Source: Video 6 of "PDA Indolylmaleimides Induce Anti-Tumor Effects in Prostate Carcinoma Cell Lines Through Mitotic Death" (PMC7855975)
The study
The authors compare how two synthetic indolylmaleimide compounds, PDA-66 and PDA-377, affect two human prostate carcinoma cell lines (PC-3 and LNCaP) and one canine line (CT1258).

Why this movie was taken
It is one of a set of live cell movies of cells given a PDA compound or only the solvent (DMSO). The frames show no cell line or dose label. The supplement's list of 48 movies makes number 6 PC-3 with 5 µM PDA-66, but the main text cites only 15 movies (controls, 5 and 10 µM), so this file may instead be LNCaP, for example with 10 µM PDA-66 or DMSO. Cells were seeded in 96-well plates and the compound was added after 24 h. Single panel, greyscale transmitted light, no fluorescent marker. One image every 15 min for 72 h; the printed clock runs from 0 to 3 days. Scale bar 250 µm.

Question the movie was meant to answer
How do the number, shape, attachment, division and survival of the cells compare between the start and end of 72 h, and what happens to individual cells?

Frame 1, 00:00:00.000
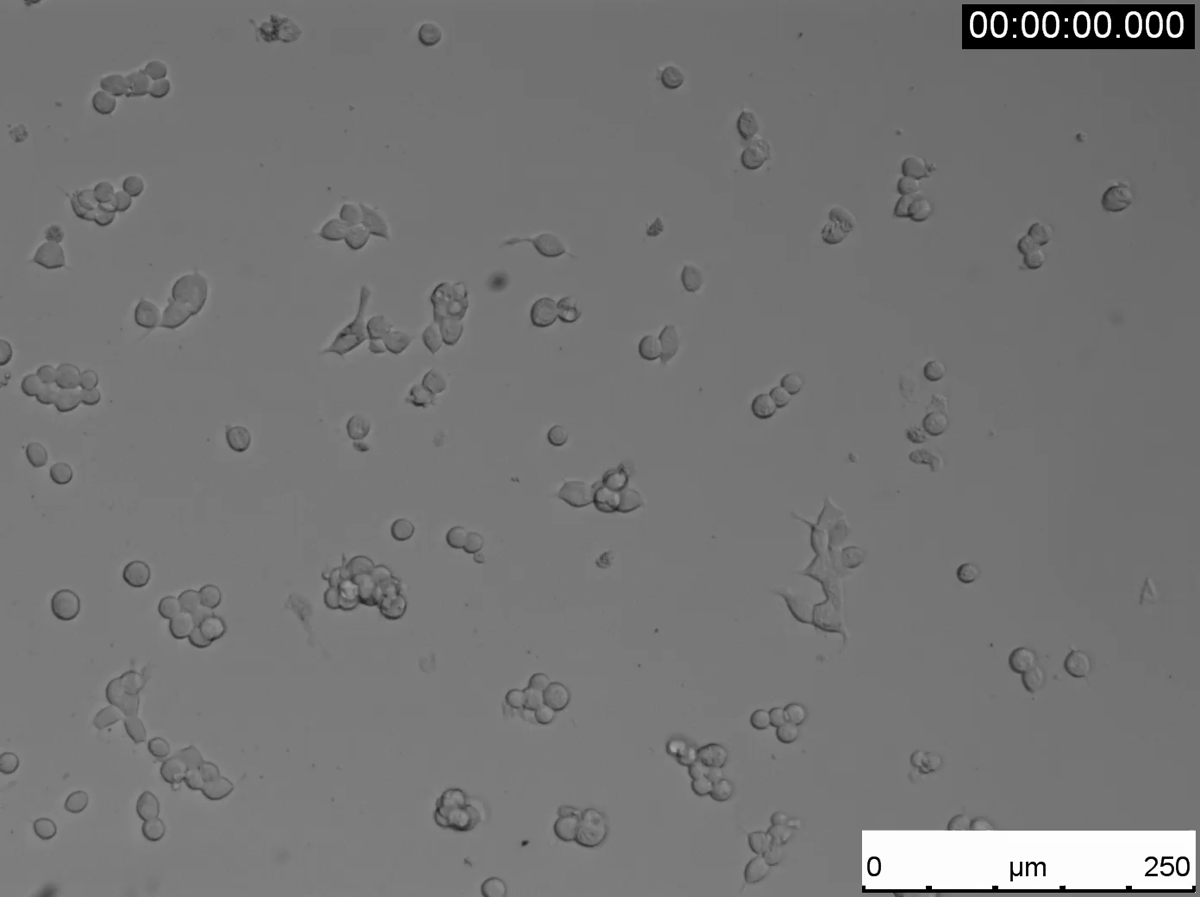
These are human prostate carcinoma cells, one day after seeding and probably just after compound or solvent was added. Such cells normally grip the plate through integrin adhesions, spread by actin-driven protrusion, hold neighbours through cadherin junctions, and round up briefly to divide on a microtubule spindle. PDA-66 was built from a GSK-3β inhibitor, but in other work it did not inhibit GSK-3 significantly and instead depolymerised tubulin, with signs of arrest at the spindle checkpoint (PMC5085236). So the movie tests whether the cells keep spreading and dividing, stall in rounded mitosis, or die.

At the start the population is sparse and only weakly attached. Most cells are smooth spheres about 15–25 µm across, alone or packed in grape-like clusters, showing that they hold each other better than the plastic. A minority have anchored: some are spindle-shaped with tapering processes, and one group has flattened into a connected, angular sheet. So many round cells are probably slow to spread rather than mitotic, though shape alone cannot separate these, nor show a drug effect yet. A few shrunken, granular bodies are probably dead cells or debris from plating. Weak adhesion is known for LNCaP (PMC4223027), and these cells resemble the small clumping cells of companion movies 4 and 5 rather than the broad, well-spread cells of movie 1. LNCaP is therefore likely, but no frame shows the dose.

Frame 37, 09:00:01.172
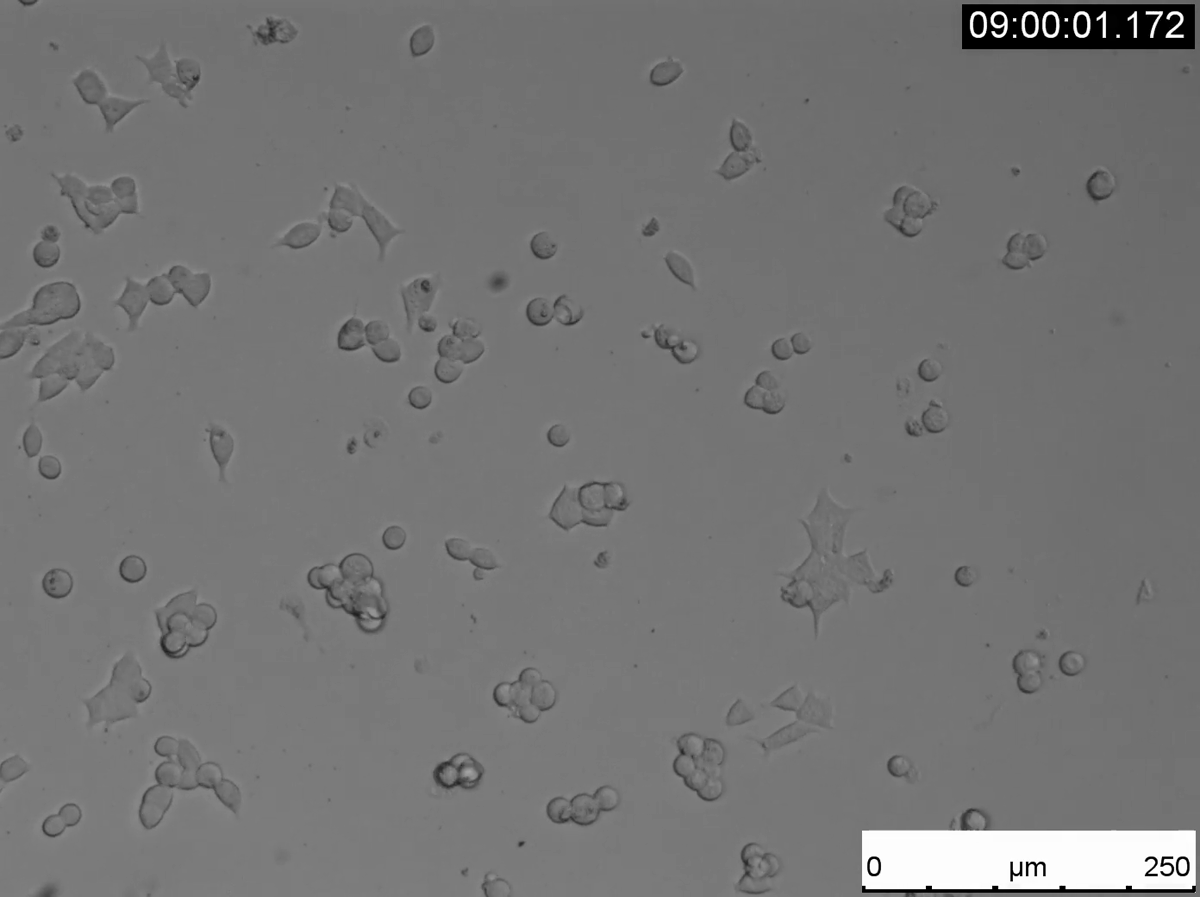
The cells are now adhering: over nine hours, many go from spheres to flat, angular shapes, probably as integrin contacts mature and actin pushes the edge outward. In the lower right, a grape-like cluster spreads by about 4.5 h and then loosens into separate thin cells, showing that its cell-cell contacts can yield to grip on the plate. Spreading is reversible, however: an isolated cell near the top flattens into a triangle, then draws back to an oval.

Many other cells remain round and clumped. One spindle-shaped cell in the upper centre retracts its processes just after 3 h and is still round at 9 h. That is longer than a usual mitosis, so it could be mitotic delay or simply weakened adhesion. Division-like events are ambiguous. In the upper right-centre, a rough, blebbing body resolves into two touching spheres by 7 h, either a disordered cytokinesis or two blebbing cells growing calm. At lower left the reverse happens: two touching cells nearly lose the border between them by 9 h, through tight compaction, fusion or regressed cytokinesis.

At least one cell dies: left of centre, it swells into a pale ghost by 3 h and then fades to remnants, suggesting membrane failure and lysis. In a central pair, one partner also balloons into a clear sphere from about 1.5 h, which shrinks and swells again. A death or two does not implicate the compound.

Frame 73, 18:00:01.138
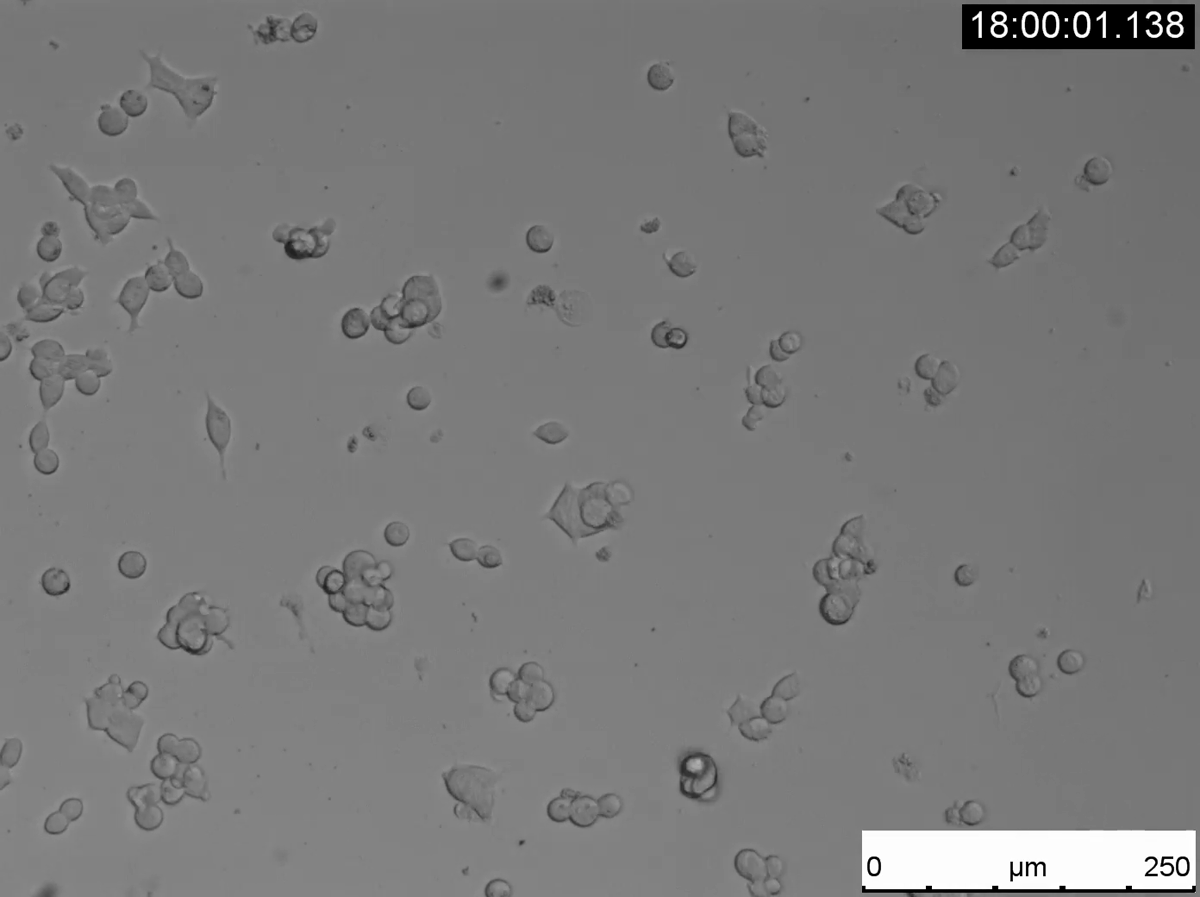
The balance has swung back from grip on the plate toward contraction and cohesion, so the spreading noted at 9 h was not a lasting trend. The connected sheet right of centre holds until about 10.5 h, then draws in and becomes a column of rounded cells. The thin cells released by the lower-right cluster also come back together as plump, touching cells. Probably actomyosin tension outcompetes weak integrin anchorage while cell-cell junctions hold. Microtubule loss can raise that tension by releasing GEF-H1, an activator of RhoA (PMC7399486), but weakly adherent untreated cells could do the same.

Attachment still occurs: one dark, compact clump near the bottom flattens into a sheet by 16.5 h, and the lone spindle cell on the left stays anchored while remodelling its tail.

The most division-like event so far is at upper right. A body that had been round or teardrop-shaped since about 5 h flattens at 11 h, pinches in the middle and is two unequal joined spheres by 12 h; the smaller is shrunken debris by 16 h. Two bodies had already been visible there at 2 h, so packed cells separating is as likely as a faulty cytokinesis. The merged oval at lower left likewise opens into two bodies by 16.5 h. Two more cells appear to die: one of the central pair leaves a crumpled remnant beside its pale ghost, and a lower-right sphere breaks up after 16.5 h. Several solitary spheres persist, too long for normal mitosis.

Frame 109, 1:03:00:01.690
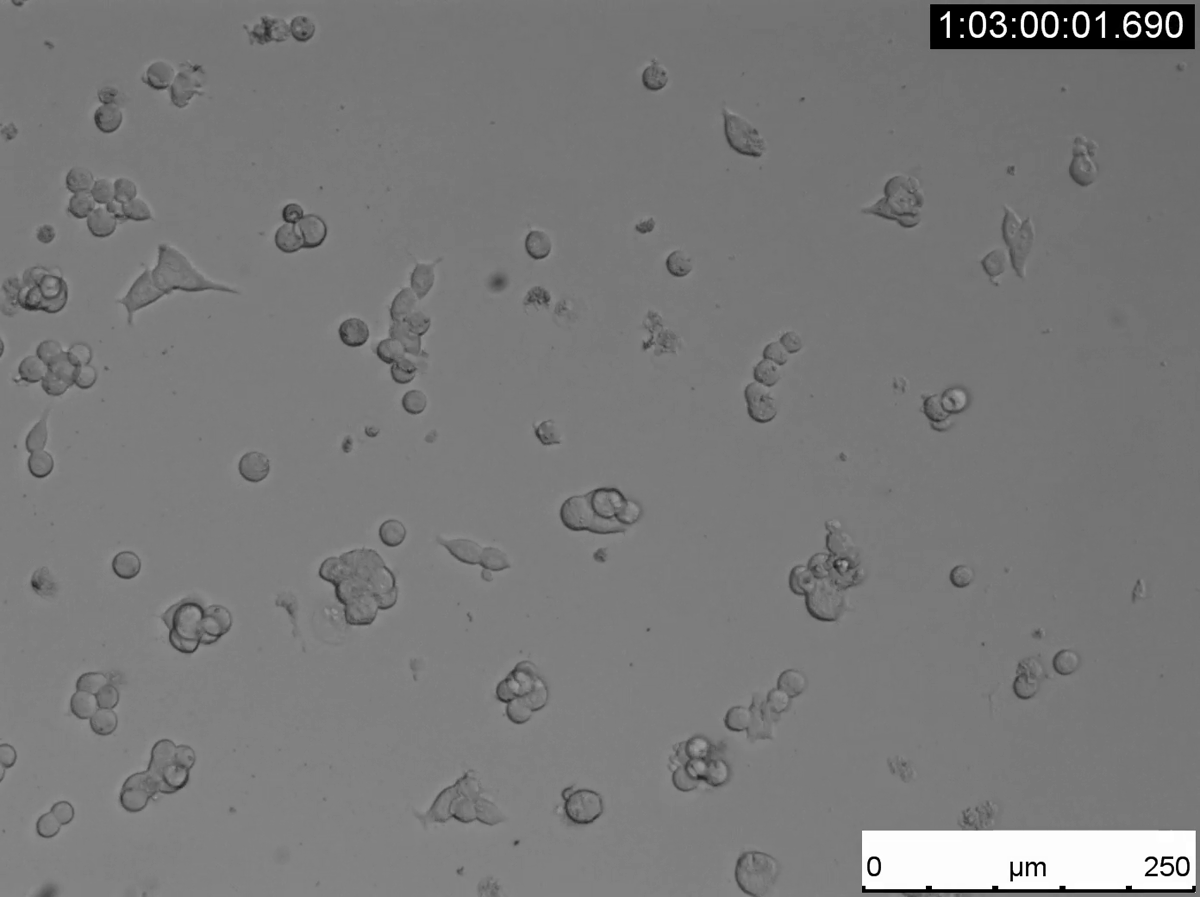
The population is now losing cells while anchored ones keep contracting. The most informative is the lone spindle cell on the left: it detaches its tapered ends and is a sphere by 18.5 h, turns rough and blebbed between 20 and 24 h, then smooths again, still one round cell at 27 h. At least 8.5 h rounded without a visible division fits mitotic delay, perhaps from spindle disturbance, but DNA is not visible. The upper-centre cell that rounded just after 3 h shows another outcome: it stays round until about 20 h and is one spindle cell again by 22.5 h, undivided.

Neighbours can also become one outline. In the bottom centre, one of three touching spheres collapses into blebs at 21 h and is debris by 24 h, while the other two merge into a single large sphere by 21.5 h. At right, an unequal pair merges into one sphere nearly 30 µm wide by 19 h, then is two again by 24 h, and one of these is granular by 27 h. Fusion, regressed cytokinesis or very tight compaction could do this; separation after more than 4 h shows that merging need not be permanent.

Sheets at lower left and centre round up, yet a left-hand group spreads into two angular cells, so adhesion machinery still works in some. Death spreads: a left sphere shrivels by 21 h, and the upper-right-centre pair ends as granular debris. Without a control, treatment remains unproven.

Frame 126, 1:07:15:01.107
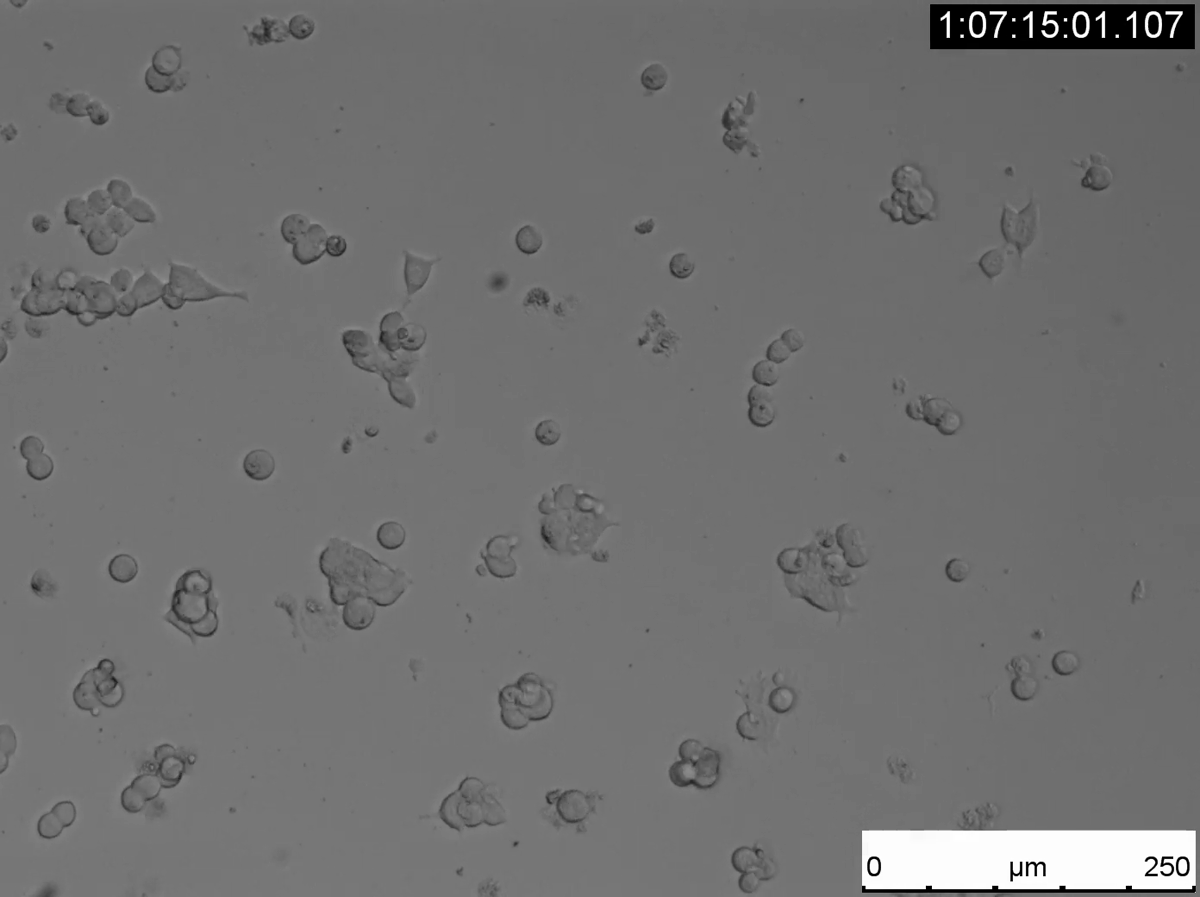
Cohesion and substrate grip are now working together, so the contraction described earlier is again only a phase. On the left, a raft of round cells drifts against its neighbouring clump and the two anchored angular cells by about 29.75 h, and they line up as one chain by 31.25 h. Cadherin contacts probably capture loosely held cells, with anchored cells perhaps providing traction. The central cluster and one to its right flatten into sheets with pointed edges, showing that rounded cells here can still be viable.

Attachment does not guarantee survival: the upper-right spindle cell draws in by about 29 h and is dark fragments by 30.5–31.25 h, a speed that fits apoptosis.

At the bottom edge, a group that showed four lobes at 22–24.5 h and had pulled into one large mass by 27 h shows its lobes again by 28.5 h. A return to an earlier lobed state points to touching cells compacting and relaxing, with blebbing possible, rather than multipolar cleavage of one arrested cell. The large merged sphere at bottom centre blebs at 30 h but stays one body. Several solitary spheres remain unchanged.

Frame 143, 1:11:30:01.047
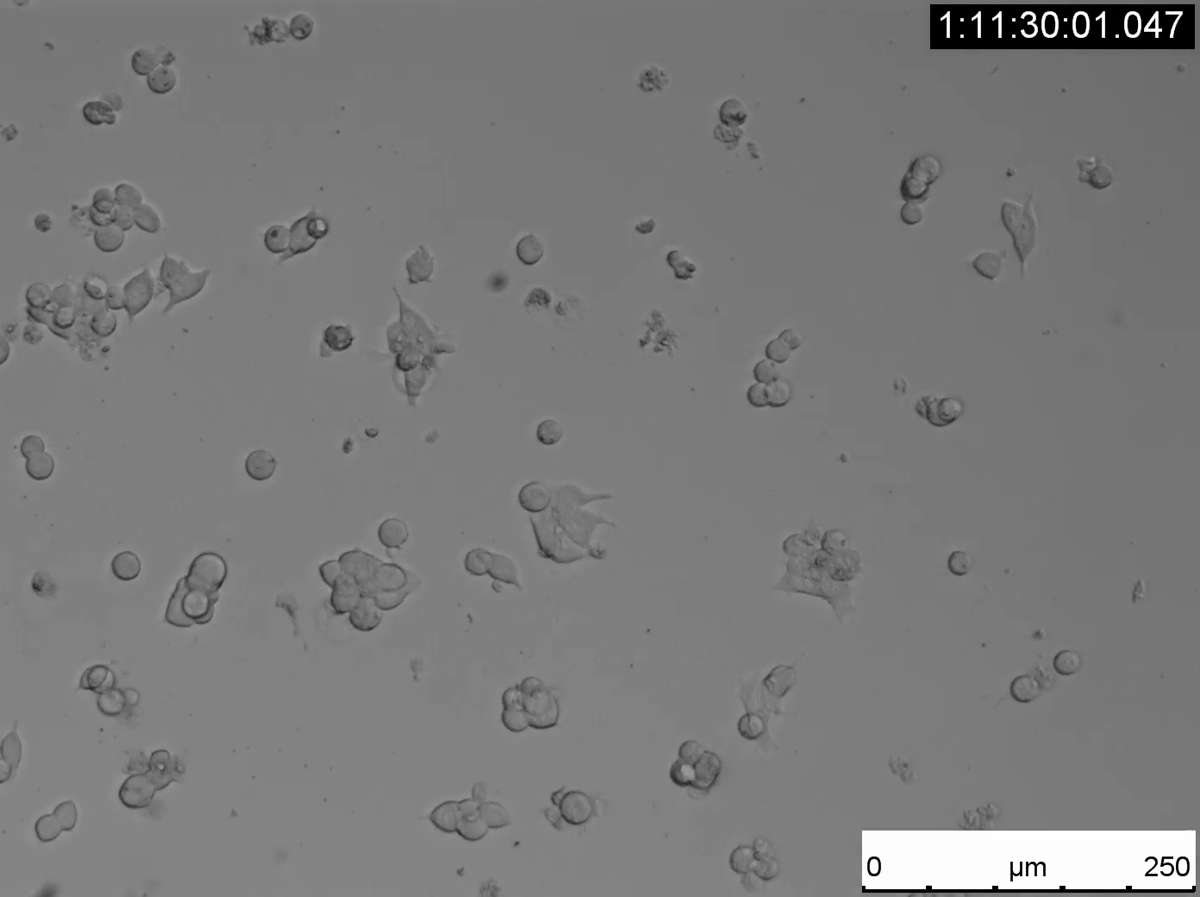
Prolonged rounding now ends in death for some cells. One solitary sphere near the top still looks whole at 35 h, is rough at 35.25 h and is a granular heap by 35.5 h. Collapse that fast fits apoptosis, perhaps after mitotic arrest or from lost anchorage (anoikis). A second sphere in the upper centre erupts into blebs at the same time and is lobed at 35.5 h; its fate is still open, because violent cortical blebbing can precede death or subside. Other spheres persist.

In the left-centre cluster, neighbours take different fates. One cell separates by 32 h, rounds smoothly, then blebs at 35.5 h. Another swells into a pale ghost from about 32.5 h and fades by the end, fitting membrane failure and lysis. The remaining cells spread into a star-shaped group, so a dying neighbour does not stop adhesion.

The raft cohesion seen at 31.25 h was temporary: its cells loosen amid debris, and the anchored cell withdraws its long tail around 34 h. The central sheet extends more points while the sheet to its left contracts into a rosette. No division is clear, and cause remains unproven.

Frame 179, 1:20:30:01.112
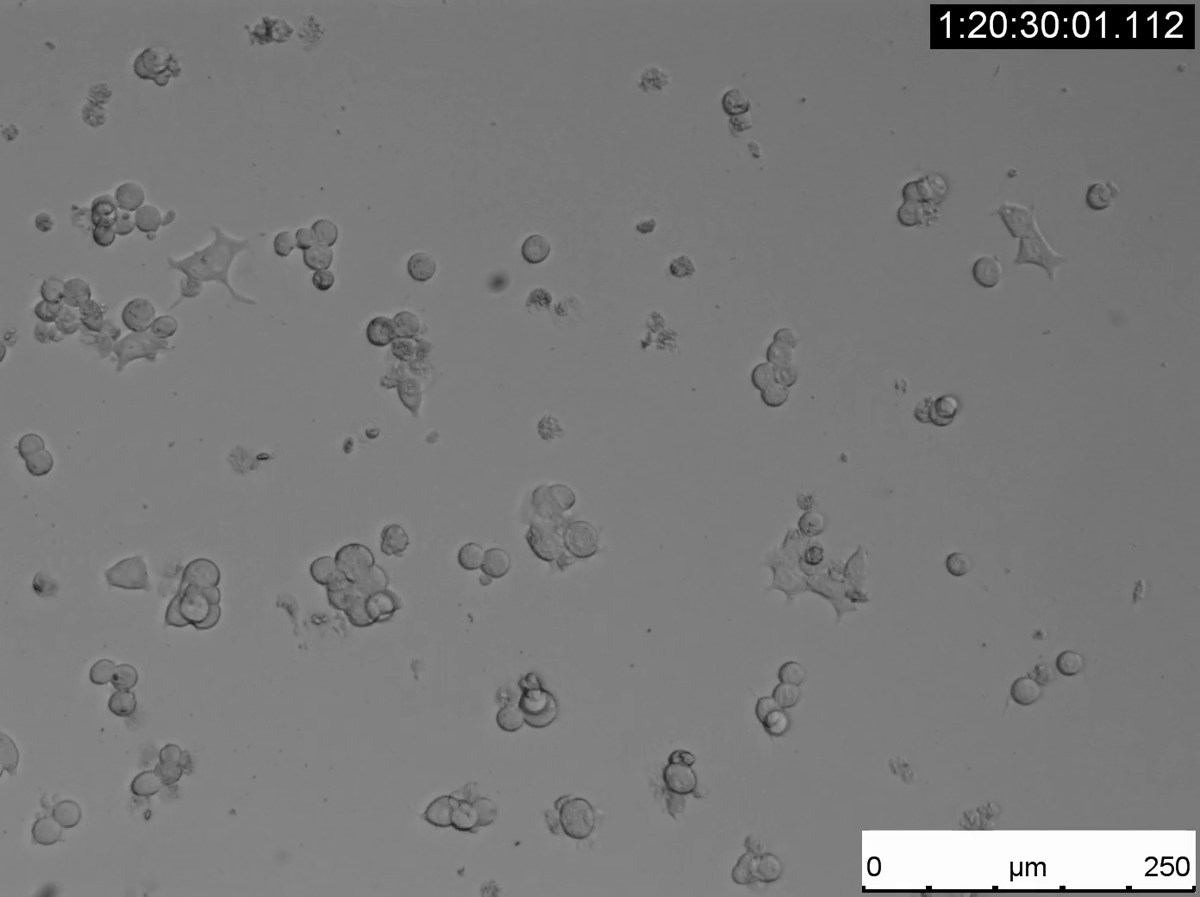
Rounding is now clearly not a single state, because long-rounded cells take opposite fates. The former lone spindle cell on the left, a sphere since 18.5 h, bursts into large blebs at 39 h, is smooth again from 39.5 to 40.5 h, then shrinks and darkens from 41 h and is pale granules by 43 h. About 22 h rounded, then apoptosis-like collapse without division, fits death after mitotic arrest, though anoikis is possible. The upper-centre sphere that blebbed at 35.5 h had also rounded again before turning granular by about 40.5 h, and at least two other spheres turn granular between 39 and 42 h. Blebbing therefore comes before death but does not time it.

A nearby sphere, round since the start, flattens between 42 and 44.5 h into an angular cell, so its adhesion machinery still worked; it may have been weakly attached, or have left a mitotic arrest without dividing.

Spreading and contraction keep cycling. The star-shaped group and central sheet round up, while the sheet to the right spreads into a star and the anchored left cell extends new processes. In the lower-left cluster, cells compact into a smooth mound by 40 h, then reappear as lobes by 41.5 h. Probably cadherin-driven compaction hides their borders, another sign that merged outlines are often reversible. No division is clear.

